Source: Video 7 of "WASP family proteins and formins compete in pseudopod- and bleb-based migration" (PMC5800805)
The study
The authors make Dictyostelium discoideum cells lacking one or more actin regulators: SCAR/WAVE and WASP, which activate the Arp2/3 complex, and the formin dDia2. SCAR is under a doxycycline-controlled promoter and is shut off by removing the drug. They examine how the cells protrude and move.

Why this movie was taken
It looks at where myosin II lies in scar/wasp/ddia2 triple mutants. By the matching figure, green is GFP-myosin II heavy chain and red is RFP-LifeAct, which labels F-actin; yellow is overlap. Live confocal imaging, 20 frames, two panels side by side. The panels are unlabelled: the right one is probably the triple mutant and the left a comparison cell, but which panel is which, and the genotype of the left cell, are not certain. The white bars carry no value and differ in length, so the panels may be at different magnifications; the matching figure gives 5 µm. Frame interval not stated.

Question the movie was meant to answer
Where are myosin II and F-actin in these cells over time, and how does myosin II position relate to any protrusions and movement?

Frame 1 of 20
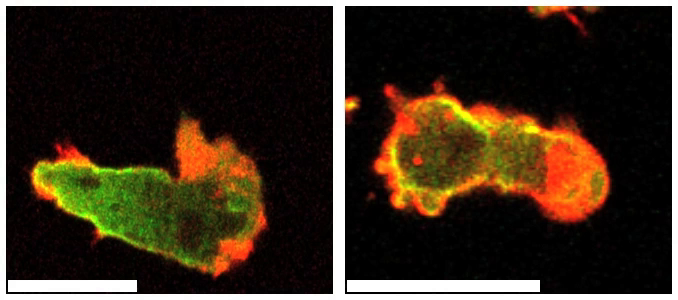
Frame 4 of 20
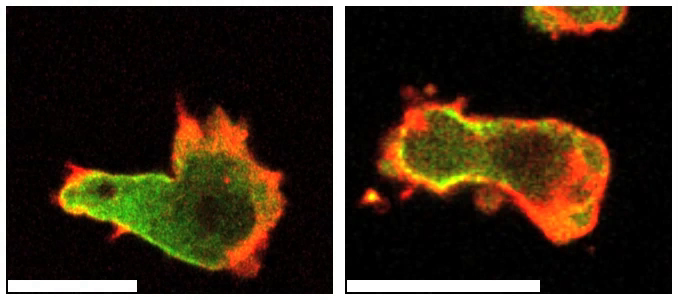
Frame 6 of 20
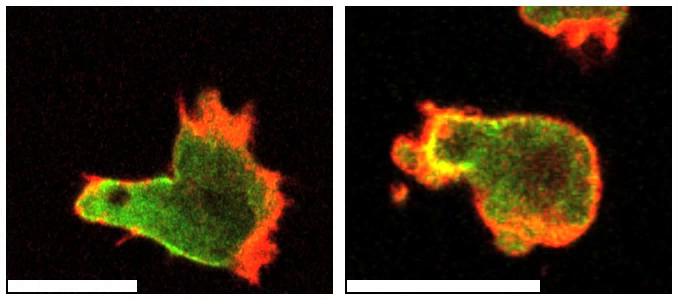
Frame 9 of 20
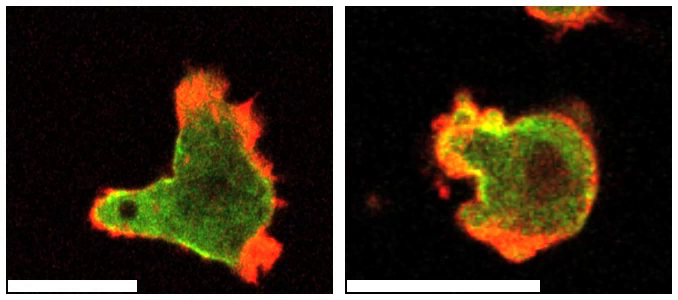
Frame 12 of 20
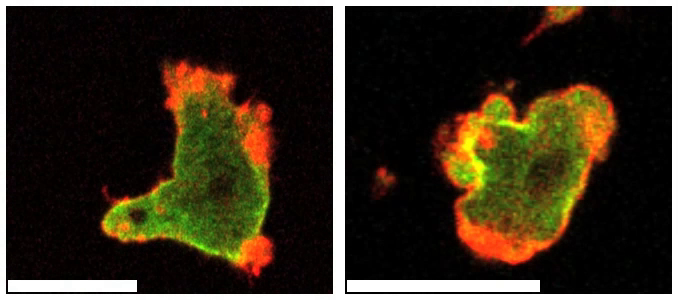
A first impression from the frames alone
The contractile notch stays almost fixed on the substrate while the cell flows past it. Seen: the inner corner of the myosin-rich waist becomes the notch corner. It stays within a small fraction of the scale bar from about frame 5 to 16 and lies close to the frame 1 waist. Meanwhile the probable nucleus, cytoplasm and rear lobe pass it, and the front changes direction. The notes treat the waist as a passing pinch. Inference: the myosin cortex may be held by an adhesion or physical snag, giving a fixed fulcrum that cytoplasm is squeezed past and around which the cell later turns. A fixed constriction is known in amoeboid cells passing obstacles, but no obstacle is visible here.

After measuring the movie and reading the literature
One dent stays put as amoeba moves on
One dent in the side of one bleb-driven amoeba stays nearly still while the cell moves on, but most dents in three pseudopod-driven cells do the same, as crawling Dictyostelium outlines are already known to do.

What could not be tested comes first. No contact or adhesion marker was imaged, the right panel has no stage-fixed object, and there is one triple-mutant cell. Any anchor or fulcrum therefore remains inference.

The dent itself is real. Over frames 5-16, about 55 s (interval), its vertex stays within 16 x 18 px, rms 7.1 px, about 4% of the scale bar, at any of four thresholds. Over frames 1-14 it is steadier in the image (7.6 px) than relative to the cell centroid (21.5 px).

The story around it needs correcting. The vertex shifts about 16 px in frame 4, when a small bleb appears beside it. The nucleus-like region crosses the waist at frames 2-4, before the stable period. During that period the rear lobe shrinks towards the dent and the centroid moves only 29 px. The opposite side of the waist is not fixed, so this is one corner and not a fixed ring. Of four long-lived dents in this cell, only two are steadier in the image than in the cell frame.

Is fixity special to this mutant? No. By the same measure it is found for 12 of 15 dents in the left cell, 16 of 17 in wild type and 18 of 23 in wasA- of Video 2. Linking dents in the moving cell frame lowers these to 11/14, 12/20 and 17/21, and the right cell to 1/3. A first outline carried rigidly with the cell scores 0 every time, so the method does not create fixity. Several Video 2 dents still drift noticeably, and Video 1 was too poorly outlined to count. Myosin at the triple-mutant corner ranges from average to nearly twice the cortex median, so it does not mark the fixed point consistently.

The source paper reports that myosin follows the blebs. Figures 5-8 show stills or population data and no dent tracking. Driscoll and colleagues already reported that curvature features on the sides of crawling Dictyostelium stay put relative to the surface, near contacts. What remains new is a single concave corner in a single bleb-driven cell.

The supplement calls the left cell scar-/ddia2-, whereas Fig. 8B labels what looks like the same cell 'control'.

Verdict: a partly confirmed observation, probably of a known kind; the fulcrum reading is untested and gets little support.

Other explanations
1. Geometric seam without attachment (about 15% as the sole cause; it may also contribute to the best explanation). For: the rear lobe shrinks (8395 to 1126 px) while the lower lobe grows (about 3400 px to 8000 px) on the other side of the dent; the vertex shifts when a bleb appears beside it. Against: does not by itself explain similar fixity in differently shaped cells.

2. Special myosin-cortex anchor or fulcrum that guides the turn (about 8%). For: myosin is often high at the vertex, up to 1.92 times the median. Against: it falls to 0.95; the opposite dent is not fixed; fixity is as strong or stronger in cells with SCAR or WASP. Untested: contact imaging, perturbation.

3. Stage drift in the right panel (about 4%). For: no fixed marker there. Against: the outline moves strongly elsewhere at the same time; no recentring on the cell.

4. Physical snag (about 3%). No obstacle is visible; not tested.

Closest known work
Nearest: PMC3305346 (Driscoll 2012), passages opened. Same: curvature features at the sides of migrating Dictyostelium are stationary relative to the surface; protrusions stop moving on contact and the outline records earlier protrusion; contact imaging places the peaks near surface contacts. Differs: mainly convex peaks, self-aggregating wild-type and aca- cells, no myosin imaging of dents, no blebbing triple mutant. What is left as new: one example of one concave corner in one scar-/wasp-/ddia2- cell.
PMC5532237, passages opened: concave flanks and bleb nucleation; not substrate fixity.
PMC12869658, opened: only one passage matched, on cortex reformation and PaxB; nothing on fixed dents in it.
PMC8666840 and PMC4598863: title and opening only; related mechanics.

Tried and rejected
Rejected: a fixed two-sided constriction ring; recentring on the cell and repeated frames; debris as stage marker; threshold dependence; fixity as special to the triple mutant. The tracker is not forced to find fixity: rigid-carry control gives 0 in all cells.
Inconclusive: Video 1. Its background drifts at most 0.2 px, but the DIC outlines catch background and a neighbour, and counts change from 27/27 and 21/25 (image linking) to 3/3 and 3/12 (cell-frame linking).
Correction to my first report: it counted Video 1 as a repeat; it should not have.

